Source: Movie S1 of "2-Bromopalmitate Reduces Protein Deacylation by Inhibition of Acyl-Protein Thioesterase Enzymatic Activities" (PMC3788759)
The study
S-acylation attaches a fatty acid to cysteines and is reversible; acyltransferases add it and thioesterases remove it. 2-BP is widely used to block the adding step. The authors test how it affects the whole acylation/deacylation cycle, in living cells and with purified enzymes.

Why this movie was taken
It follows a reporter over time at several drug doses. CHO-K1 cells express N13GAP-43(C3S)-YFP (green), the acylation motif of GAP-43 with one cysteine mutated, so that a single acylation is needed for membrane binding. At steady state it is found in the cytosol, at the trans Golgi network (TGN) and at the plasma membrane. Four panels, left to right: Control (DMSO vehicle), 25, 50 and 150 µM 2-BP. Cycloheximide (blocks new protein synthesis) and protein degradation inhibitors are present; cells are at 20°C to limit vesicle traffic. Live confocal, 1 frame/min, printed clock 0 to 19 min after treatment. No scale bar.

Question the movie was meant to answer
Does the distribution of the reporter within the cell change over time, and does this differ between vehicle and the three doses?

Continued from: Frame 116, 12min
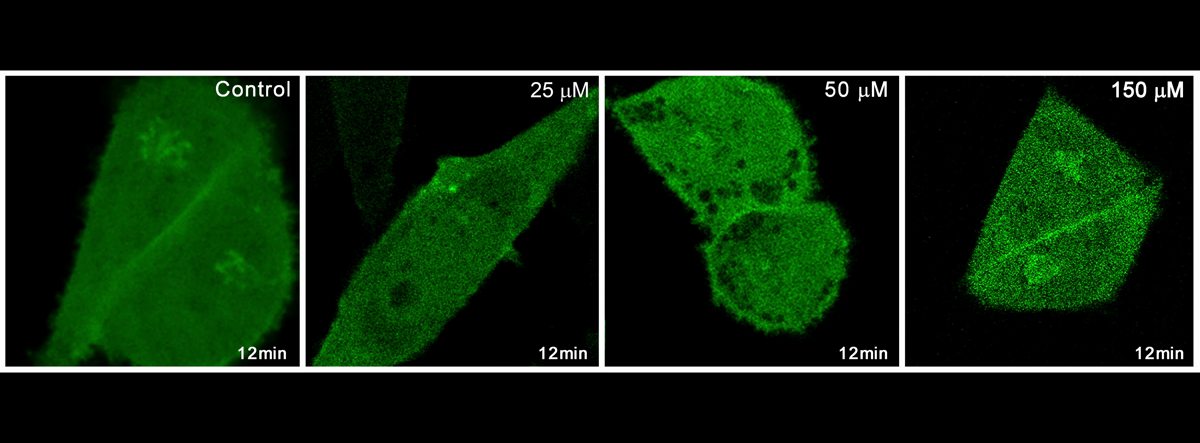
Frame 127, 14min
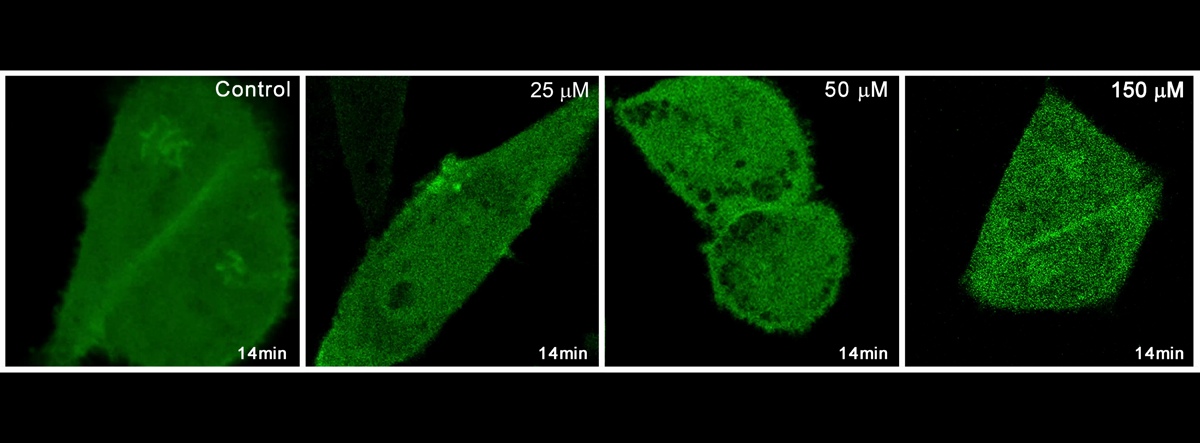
The 150 µM cells are close to emptying their TGN pools. Both clusters are still visible, though dim and patchy, at 13 min, and by 14 min the upper one is a faint patch and the lower a diffuse one, each at about a tenth of its strongest contrast. This continues a decline that began at about 7 min and passed half near 10 min. Thioesterases are probably releasing this reporter without replacement, later than at 25 or 50 µM, as deacylation that is slowed rather than stopped would predict. The contact has spread into haze at one end but still carries reporter. Its contrast is lower than at the start, so some plasma membrane reporter may be leaving too.

The 25 µM cell's central TGN stays depleted. Its margin folds into a small lobe by 14 min, and the brighter zone beneath is probably stacked plasma membrane. The compact spot has now begun to dim, and its neighbour fades again.

TGN pools at 50 µM stay very faint, and control clusters persist, reshaped and somewhat softer.

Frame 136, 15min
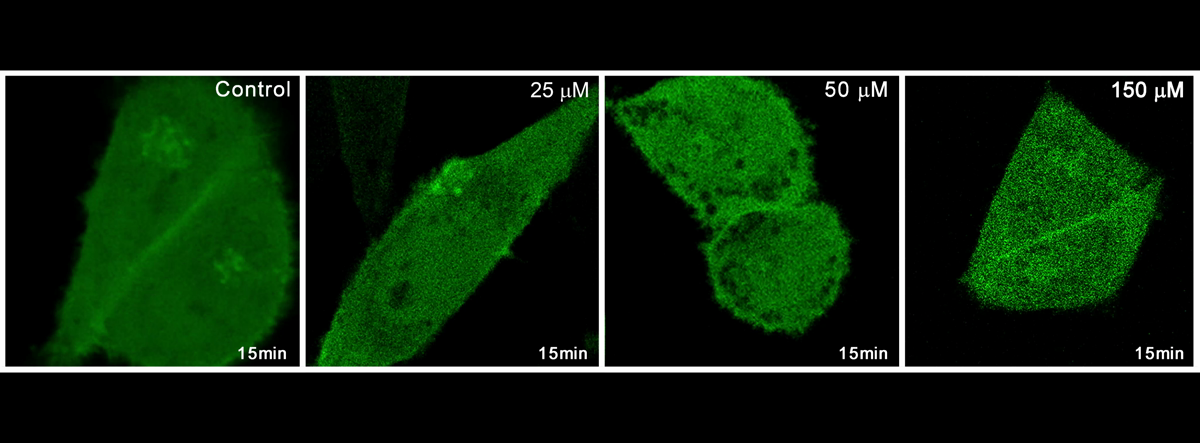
The 150 µM cells keep only traces of acylated reporter at the TGN. The upper cluster is down to a few faint lobes and the lower pool to a weak patch, continuing the fall of the preceding minutes. The contact is a narrow line, so the fading TGN is not explained by a generally blurred slice. Thioesterases are probably releasing reporter without replacement, later than at the lower doses, as slowed but not abolished deacylation would predict. The contact line itself is less bright against the cytosol than early in the movie, although it persists while the TGN is almost gone, so plasma membrane reporter seems to be leaving more slowly.

The 25 µM cell's central TGN stays depleted, while its marginal lobe has flattened over the compact spots. The larger of these is now clearly dimmer, at about twice the cytosol instead of three times, so this slow membrane also appears to be draining. At 50 µM, the vacuole-like spaces near the contact stay in view without the TGN recovering. Control clusters reshape but remain distinct, so acylation there still offsets release.

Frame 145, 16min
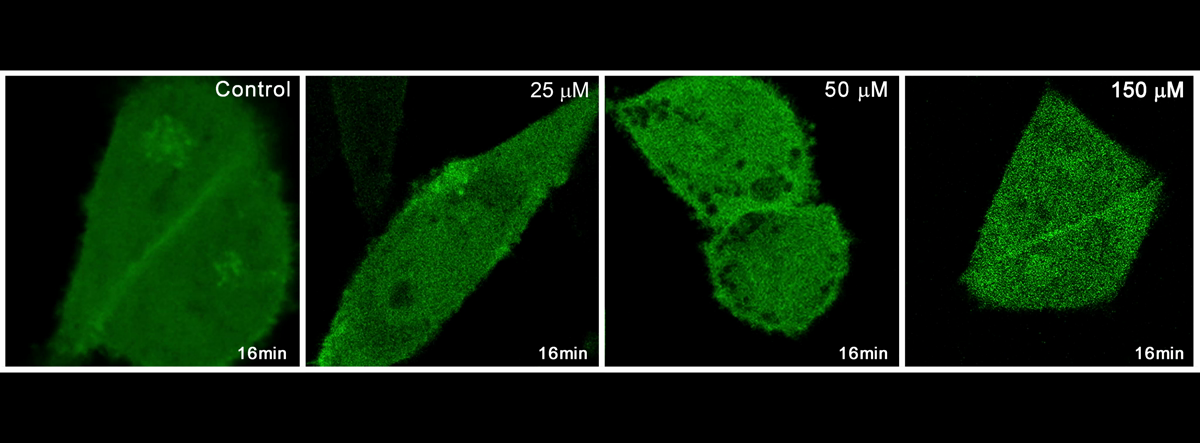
The 150 µM cells remain low in acylated reporter at the TGN, with only weak traces left in the upper cell and a faint patch in the lower. The steady loss has not reversed, which favours real deacylation without replacement over a passing change of slice. Reporter still marks the contact, though less evenly at one end and at lower contrast than at the start. Since the vehicle contact has kept its contrast, some plasma membrane reporter is probably being released too, although tilt of the membranes could contribute.

At 50 µM, the upper cell's large vacuole-like space beside the contact is as sharply outlined as before, while neither TGN pool has returned.

The 25 µM cell's central TGN stays depleted. Its compact spots are harder to separate as the overlying margin flattens and ruffles, and the larger has dimmed further, so overlap and slow deacylation may both be at work. The cell's far end has started to brighten, perhaps because it is thickening as it draws in. Control cells keep both TGN clusters, slightly reshaped, so acylation there still offsets release.

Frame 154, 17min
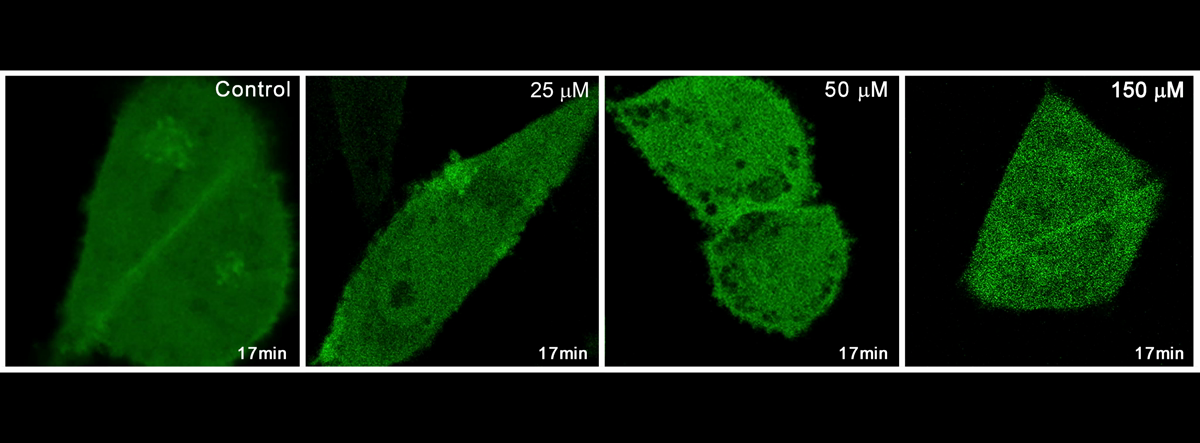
The 150 µM cells now have almost no acylated reporter visible at the TGN. The lower cell's faint patch has merged into the cytosol and the upper cell keeps only a trace, so a decline that began at about 7 min has run nearly to its end. Thioesterases are probably still releasing reporter that is not re-acylated, making this dose slower to drain than 25 or 50 µM but not protected. The contact between these cells still carries reporter but is thinner and fainter, at roughly half or less of its starting contrast, while the vehicle contact has barely changed. Partial loss from the plasma membrane is the likelier cause, although tilt has altered this line before.

The 25 µM cell's central TGN stays depleted, while its margin pushes out a small, rounded, reporter-lined bleb or ruffle above the bright zone, showing that the cortex remains active. The compact spot below that zone is now much weaker than it was.

At 50 µM neither TGN pool returns, although the vacuole-like spaces barely change. Control clusters persist, a little softer, so acylation still offsets release there.

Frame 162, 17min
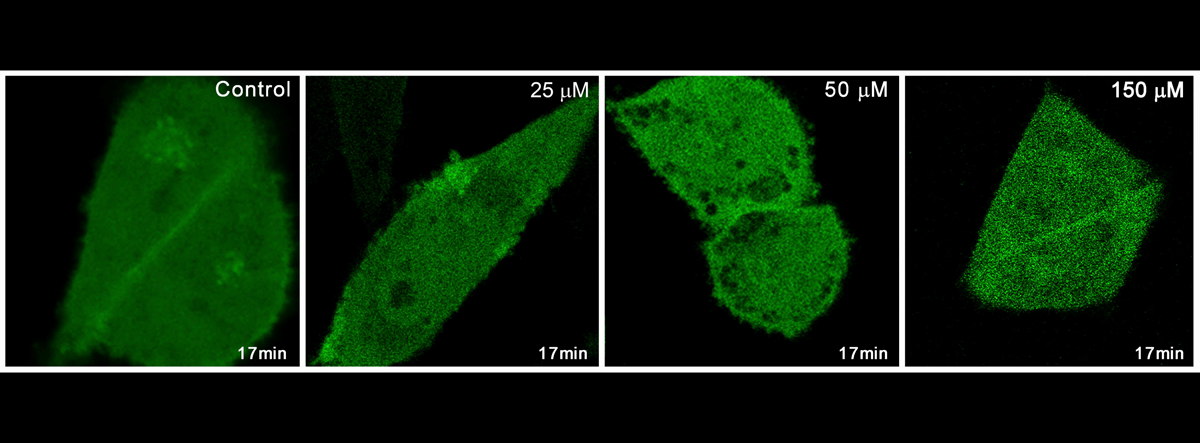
The reporter does not change at any dose. The clock still reads 17 min and every cell edge, contact and TGN element matches apart from flicker, so this is almost certainly the same time point held on screen. It cannot show whether the last TGN reporter at 150 µM is still being deacylated or whether the contact there keeps weakening.

The held image does show that the two membrane pools differ. TGN contrast is nearly gone at 50 and 150 µM, yet the contacts between cells at both doses still carry reporter, weaker than at the start but plain, so the plasma membrane has not been emptied to the same extent. Deacylation may be slower there, but two adjoining membranes also give a stronger signal than one. The graininess at 150 µM could hide a small residual TGN pool, so "almost none visible" should not be read as complete deacylation.

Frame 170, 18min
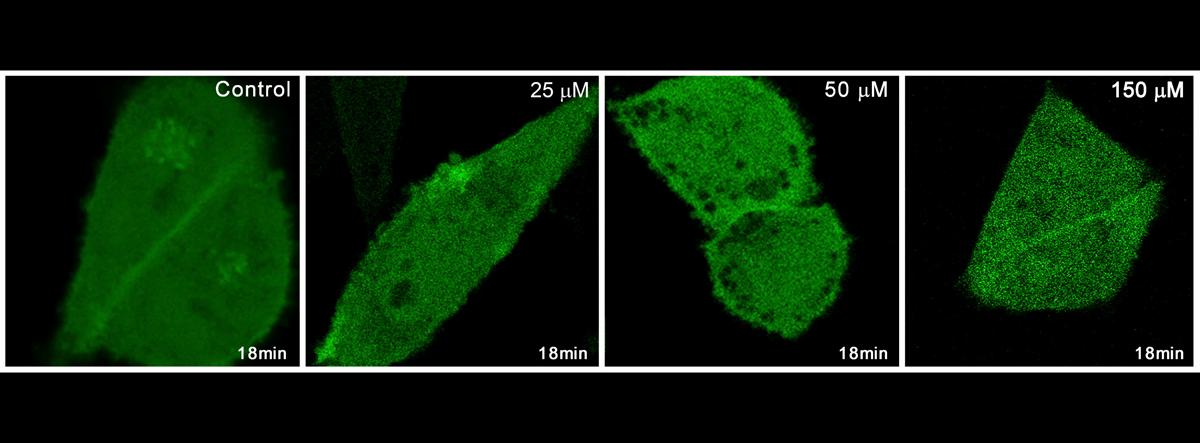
The 150 µM cells remain without a clear TGN pool of acylated reporter, and their contact stays faint, with about the same contrast as at 17 min and roughly half of what it carried early on. The line is still visible along much of its length, so the plasma membrane is losing reporter more slowly than the TGN did and is not empty. The vehicle contact keeps its contrast, which argues against imaging alone as the cause.

The 25 µM cell stays depleted at its central TGN. Its cortex is still remodelling: rounded blebs or ruffles now line the margin, with a thin loop of membrane farther along, and the zone beneath is brighter, probably from folded plasma membrane rather than re-acylation at the Golgi. The far end of the cell is also brighter, which suggests that the cell is thickening there as its shape changes. The compact spot is now hard to separate from the bright zone.

At 50 µM the TGN pools remain very faint, with little change in the vacuole-like spaces. Control clusters persist, so acylation still balances release.

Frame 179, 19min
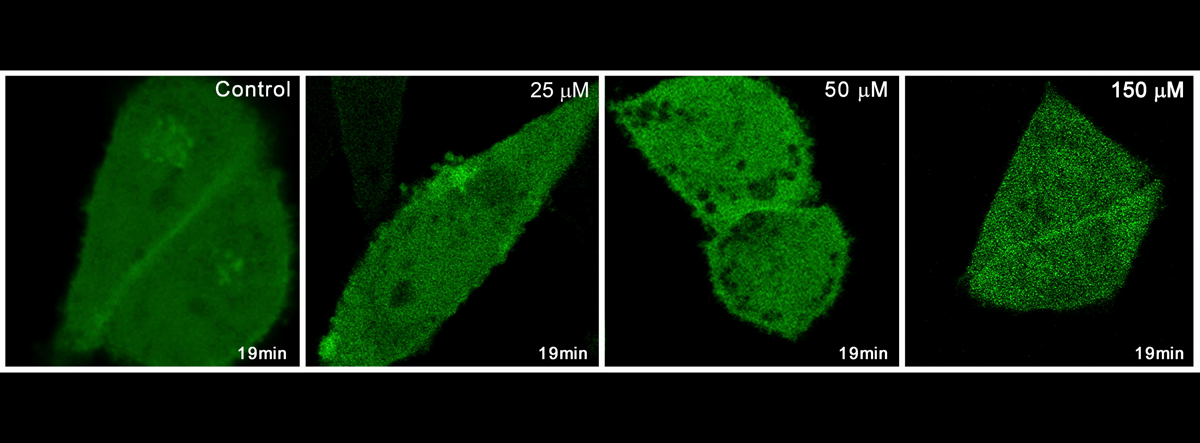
The acylation cycle ends the movie out of balance in all three drug conditions. At 150 µM neither TGN pool has returned, while the contact between the cells still carries a faint reporter line, wider and hazier at one end. Continued deacylation with too little re-acylation explains the lost TGN pool best. The 25 and 50 µM cells also stay depleted, whereas control cells keep both TGN clusters at about three quarters of their starting contrast, so handling and imaging alone are unlikely to cause the loss.

The later loss at 150 µM, which began at about 7 min and passed half near 10 min against 5 to 7 min at the lower doses, fits a drug that also slows thioesterases at high dose. With one or two cells per condition, however, differences in starting pool, expression or drug uptake could also shift the timing, and purified enzymes would test this directly.

The 25 µM cell's margin now carries more distinct rounded blebs or ruffles above its bright zone, so cortical remodelling continues, whether or not the drug drives it.

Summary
The CHO-K1 cells keep the singly acylatable GAP-43 reporter cycling: acylation anchors it to membranes and thioesterases release it to the cytosol. With synthesis and degradation blocked and traffic slowed at 20°C, the TGN pool mainly reports the balance between these steps, though some vesicle export may remain.

At 0 min all conditions hold reporter at the TGN, in the cytosol and at cell contacts. Control cells keep both TGN clusters to 19 min, at about three quarters of their starting contrast against the cytosol, so acylation still largely offsets release. The 25 µM cell's central TGN weakens from about 2–3 min, passes half near 5 min and is nearly gone by 9–10 min. The 50 µM pools pass half at about 6–7 min and leave only faint traces by 11–12 min; the same reporter had a TGN half-life of 6 min at this dose in earlier work (PMC2994833). The 150 µM pools stay strong to about 6 min, then fall steadily, passing half near 10 min, with a tenth left at 14 min and almost nothing by 17–19 min. Reporter at the 150 µM contact falls more slowly, to roughly half. Deacylation without enough re-acylation is the likeliest cause.

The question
Yes, the distribution changes with drug and stays broadly steady in vehicle. The movie answers this clearly for the TGN, and only partly for dose. All three doses drain the TGN, but the highest drains it last: at 10 min the 25 µM central TGN is nearly gone, 50 µM has about a quarter and 150 µM about half. Once under way, the 150 µM loss is not much slower than the others; it mainly starts later. Slowed deacylation at high dose would fit, suggesting that 2-BP impairs thioesterases as well as acylation. However, there are only one or two cells per dose, the brightest 150 µM TGN pixels are clipped early on, and the 150 µM panel shows the same image at 0 and 3 min, so its early course is uncertain. Uptake or starting pool could also set the delay.

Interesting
1. Plasma membrane reporter also falls, but more slowly. The 150 µM contact loses roughly half its contrast by 17–19 min while the vehicle contact stays level, and the 25 µM cell's free margin loses much of its reporter rim by about 8 min. Slower deacylation at the plasma membrane is possible, but membrane tilt and the doubled membrane at contacts complicate the comparison. Confidence is moderate for the loss and low for its cause. A membrane dye with z-stacks, and local photoactivation of the reporter, would test this.

2. One compact spot near the 25 µM cell's edge keeps about three times the cytosolic signal to 10 min, long after another small spot and the TGN have faded, and then dims from about 13 min. A control cell also has such a spot at 11 min. They could be endosomes or detached Golgi elements that release reporter slowly. Confidence is good for the delay and low for identity, especially once folded membrane overlaps them. TGN and endosome markers with single-spot tracking would help.

3. The 25 µM cell's margin ruffles and forms rounded bleb-like projections, most distinct at 18–19 min, as its far end brightens. The drug might alter acylated cortical proteins, but cooling, imaging stress or normal motility are alternatives, and the 50 µM cells had rough edges at 0 min. Confidence in a drug effect is low. Actin and membrane imaging in many vehicle- and drug-treated cells would test it.

